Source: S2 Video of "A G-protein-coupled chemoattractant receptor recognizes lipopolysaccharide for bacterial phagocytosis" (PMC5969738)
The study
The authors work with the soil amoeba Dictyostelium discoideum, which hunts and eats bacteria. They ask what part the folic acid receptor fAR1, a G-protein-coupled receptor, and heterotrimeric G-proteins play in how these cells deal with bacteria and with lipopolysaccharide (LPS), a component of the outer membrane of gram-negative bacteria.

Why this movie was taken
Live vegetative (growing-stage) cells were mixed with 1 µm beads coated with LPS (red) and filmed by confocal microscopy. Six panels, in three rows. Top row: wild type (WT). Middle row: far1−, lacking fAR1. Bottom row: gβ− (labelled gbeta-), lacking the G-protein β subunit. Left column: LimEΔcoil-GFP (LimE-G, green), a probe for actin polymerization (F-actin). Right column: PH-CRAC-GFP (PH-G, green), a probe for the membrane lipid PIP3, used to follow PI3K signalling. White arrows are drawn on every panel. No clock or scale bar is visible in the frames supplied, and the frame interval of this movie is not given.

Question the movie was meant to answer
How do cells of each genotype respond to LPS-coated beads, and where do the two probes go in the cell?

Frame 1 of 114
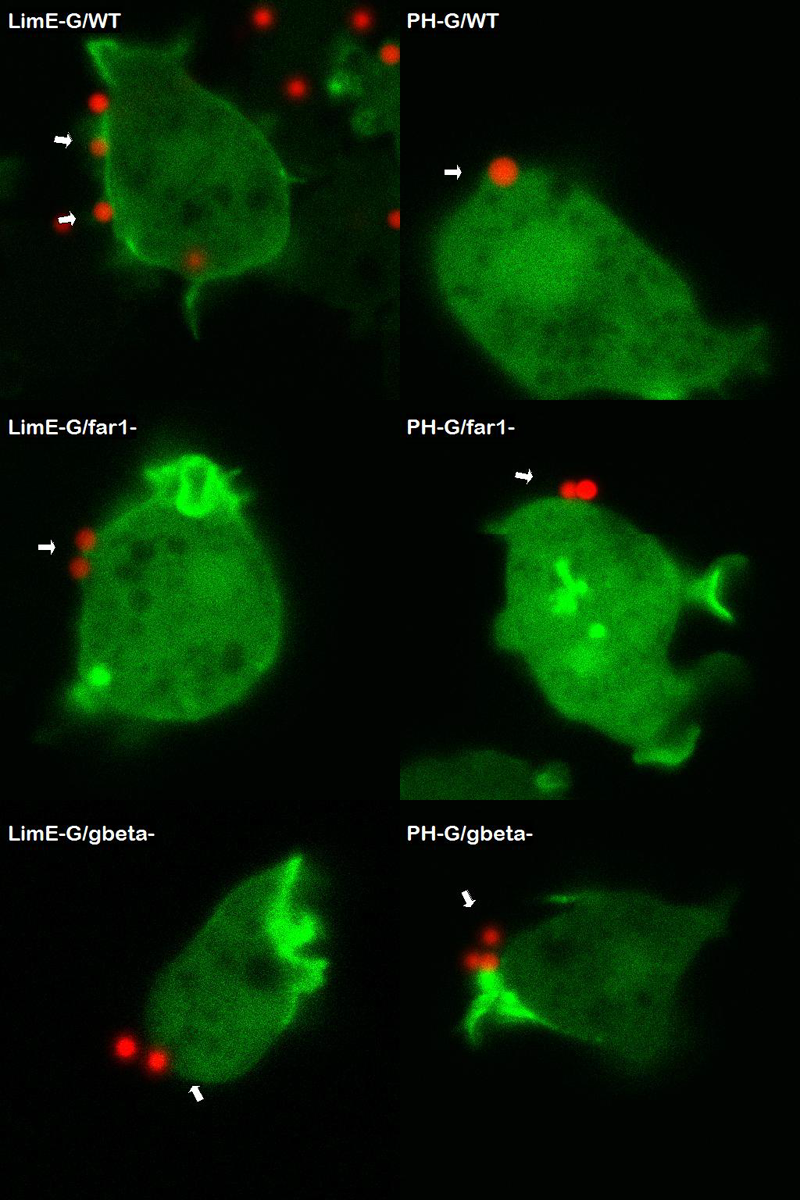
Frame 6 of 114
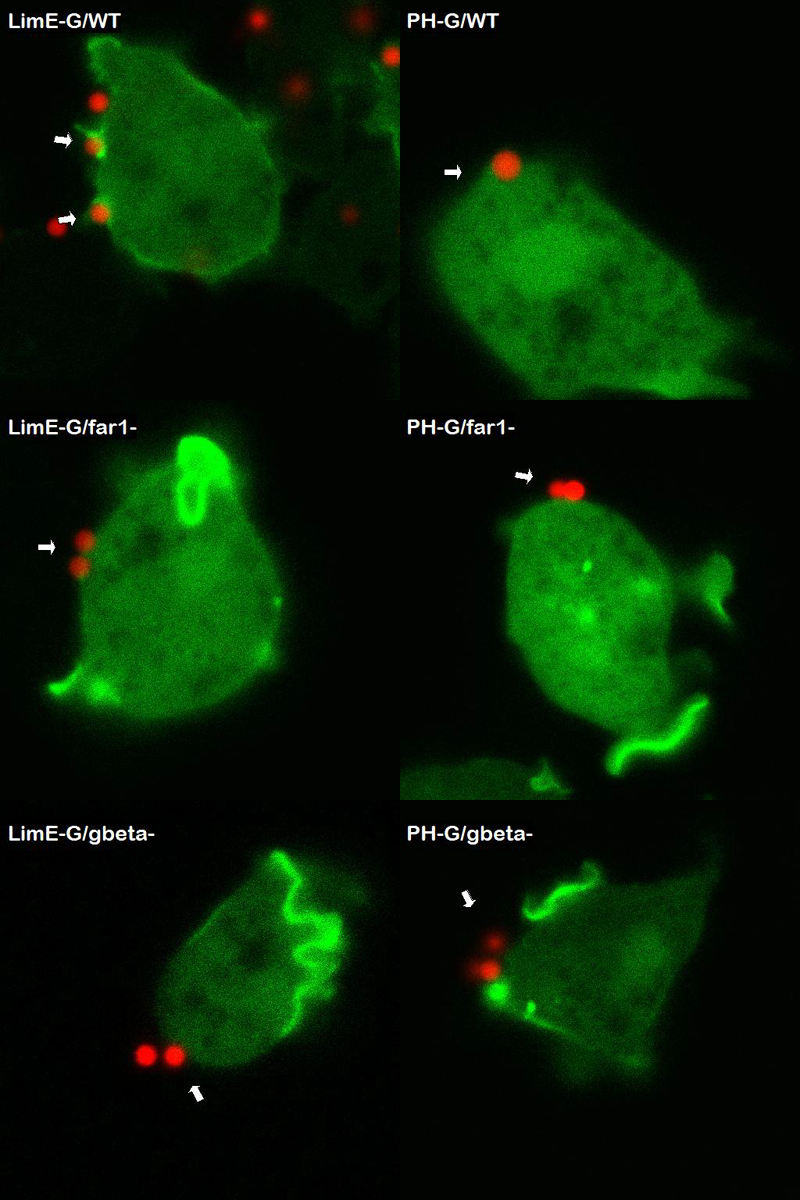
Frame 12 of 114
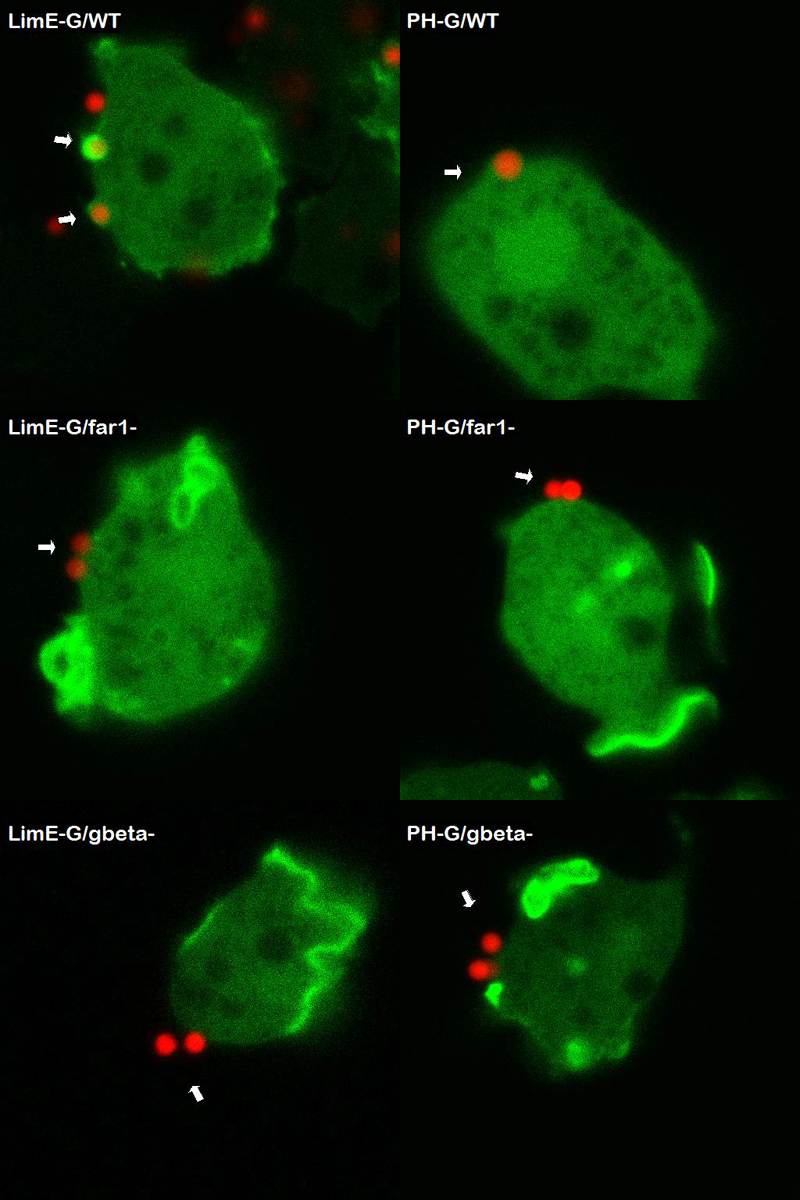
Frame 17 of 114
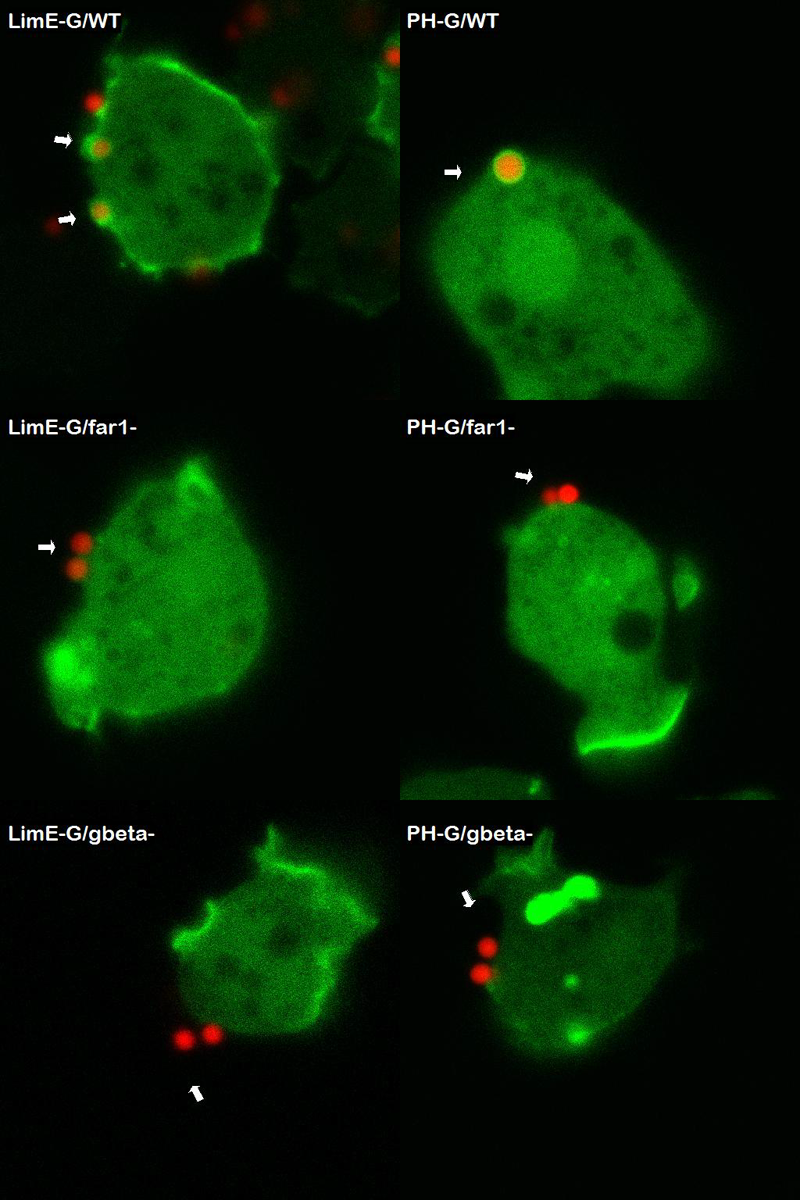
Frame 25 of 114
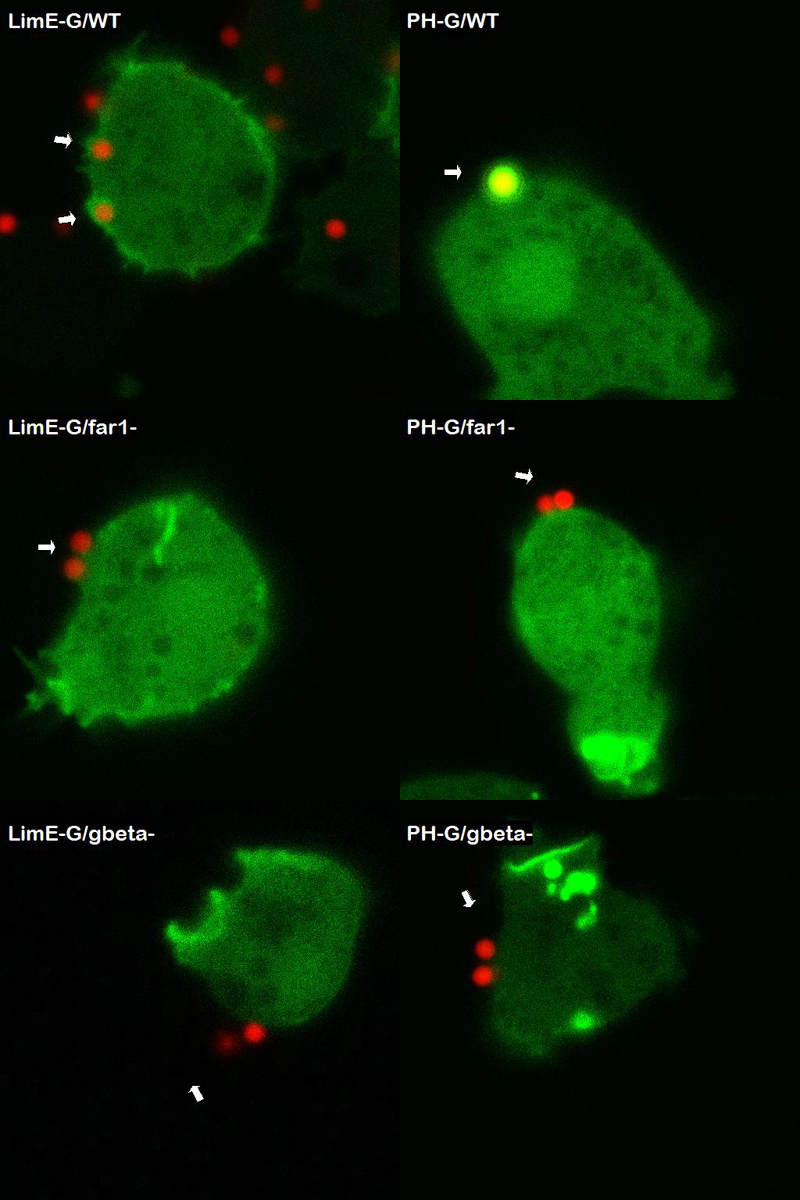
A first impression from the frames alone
F-actin seems to be passed between neighbouring bead contacts, as if cups compete. Seen: both arrowed contacts carry actin at frame 6. While the upper bead is ringed (10-13), the lower contact drops to a thin rim. As the upper ring weakens (17), the lower bead is ringed (17-23). The neighbour gains transient patches at 17-18 and 26-27, when another ring is fading. Inference: adjacent cups may compete for a limited local factor (Arp2/3, active Ras/Rac, G-protein, membrane), so uptake becomes serial and the weakest contact aborts. Competition between macropinocytic cups is discussed for Dictyostelium. Competition between phagocytic cups micrometres apart is not addressed in the background. This is a single pass in one cell; later passes are replays.

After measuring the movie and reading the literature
Bead cups fire in turn; competition unproven
In one amoeba touching several coated beads, an actin shell formed on one bead and then on its neighbour, but nothing measured shows that the beads compete: the one clear handover happened while a third bead and about half of the remaining cell edge also brightened.

The tests that would settle this (many cells, one to three beads at known spacing, 3D) cannot be run: the movie offers one wild-type LimE cell, 36 unique frames, replayed, and one clear handover.

An amoeba holding several beads could engulf them independently or make them compete for shared machinery. The first reader saw actin appear on one bead, then its neighbour, and suggested competition.

The order is real. LimE at the upper contact peaks at frame 13 (3.18 times cytoplasm) and fades by 24. The lower contact is briefly bright at 5, quiet in 8-15, peaks at 19 (2.60), and rises again at 26. An unarrowed top bead gains patches at 17 and 26.

Competition is not supported. Two successive single bumps look reciprocal by construction. Upper and lower are uncorrelated over the pass (r=-0.13); in the chosen window r=-0.54 has p=0.11; removing any one surge leaves no relation. The lower contact is as quiet at 28-34, without an upper ring. The ring's excess is about 2% of in-plane LimE, so reporter depletion is unlikely; scarcer factors are untested. Low power means competition is not excluded either.

At frame 17 the top contact and 12 of 23 bead-free sectors brighten with the lower one. I first read this as a cell-wide surge driving the contacts; counting narrows it. Lower brightening joins a broad cortical surge in 1 of 3 cases: at frame 3 the cortex surges without it, and at 26 only 5 sectors rise, within the null. Lower-cortex correlation loses significance without frames 16-21 (p=0.09), and the upper contact ignores the cortex (0.18).

Both arrowed beads end with green on their outer side, weaker and later for the lower one (0.52-0.58 at 31-34, 1.08 at 36). No abort is visible; closure is unproven. Several beads change red intensity together at 5, 18 and 24-25, suggesting focus steps beside two of the lower contact's rises. Its bead is brighter in red at 10-13 than when ringed, so loss of focus is not favoured, but one plane cannot exclude it.

The source prints the first half: Fig 3D shows both contacts with actin at 10, then the upper ringed and the lower thin at 26. Figs 2, 4, S1 and S3 add no timing between cups. The nearest paper opened, PMC3022777, already describes out-of-step cups on two yeast in one cell. What remains is a single record of two LPS beads ringed in turn: seen once, cause untested.

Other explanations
1. Local competition (first reader): about 15%. For: lower quiet in 8-15, rising as upper falls; r=-0.54 in 4-27; -0.56 in 5-17. Against: p=0.11 in that window and no relation over the pass; lower is equally quiet at 28-34 (1.00-1.30) with no upper ring; top and half the bead-free sectors rise with lower at 17 (n=1 event); no visible abort.

2. Partial-cortex surges set when contacts fire: about 10%. For: lower and top co-rise in 2 of 3 surges; top-cortex r=0.76. Against: only 1 of 3 surges has lower plus broad cortex; frame 3 has no lower rise; frame 26 has 5 of 23 sectors, within null; lower-cortex loses significance without 16-21 (p=0.09); upper ignores cortex (0.18); low-top partial r given cortex is 0.18.

3. Whole-cell budget, with the upper ring suppressing all other cortex: about 5%. For: N and NE cortex low in 6-16, surging at 17-18. Against: equally low at 30-36 without a ring; upper-cortex r is +0.18.

4. Focus and sectioning as the main cause: about 10%, and probably a contributor. For: red steps at 5, 18, 24-25. Against: lower bead red is 175-201 at 10-13, brighter than when ringed (139-165 at 17-21); the frame-17 rise precedes its step; low-top pooled within focus stretches is 0.62. One plane cannot exclude it.

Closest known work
Nearest: PMC3022777 (opened, keyword passages). Dictyostelium with yeast: one cell releasing one particle while partly taking up another, retracting cups asynchronous (Fig 10d); cups stall and resume. Same: neighbouring cups out of step. Differs: large bi-lobed yeast, myosin-II readout. Left as new here: only a frame-by-frame LimE record of two LPS beads ringed in succession, n=1.

PMC4758609 (opened, keyword passages): LimE in 10-degree cortical sectors; local oscillators weakly coupled in wild type, synchronised by acute Gbeta sequestration. Same: repeated multi-sector cortical LimE rises. Differs: no particles; regular period of about 10-13 s, not found here.

PMC2851664 (opened, keyword passages): actin/PIP3 waves resemble phagocytic cups. Differs: spontaneous.

PMC5154761 (opened, keyword passages) and PMC7616836 (opened, keyword passages): cup patterning; no passage on competition between cups found.

PMC11658709 (not opened, abstract only): Rac1 oscillations in vegetative cells.

Searches on cup competition: no title or opening reports it for phagocytic cups.

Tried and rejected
- Replays counted as repeats: rejected, exact 36-frame loop.
- Anticorrelation, whole pass, chosen window, increments, leave-one-surge-out: none significant.
- Upper-top anticorrelation: r=-0.34, p=0.07 in 4-27 (mean signal) but -0.32, p=0.15 by peak and none over the pass.
- Lag: upper leads lower by 7 frames (r=0.76), as any two successive bumps would; not evidence of transfer.
- My earlier 'cell-wide surge': narrowed. 12 of 23 sectors at frames 3 and 17; frame 26 within null; the SE sectors do not jump at 17.
- Lower-cortex coupling: loses significance without frames 16-21. Low-top given cortex: partial r 0.18.
- Within frames 1-4 lower-top is -0.37 (4 points).
- Regular oscillator: no convincing repeat peak in autocorrelation.
- Constant shared total: upper+lower varies 1.78-3.37.
- Loss of focus at 10-13: not favoured, not excluded.
- far1- control: no cup formed, uninformative.
Many correlations were computed; p-values are not corrected.

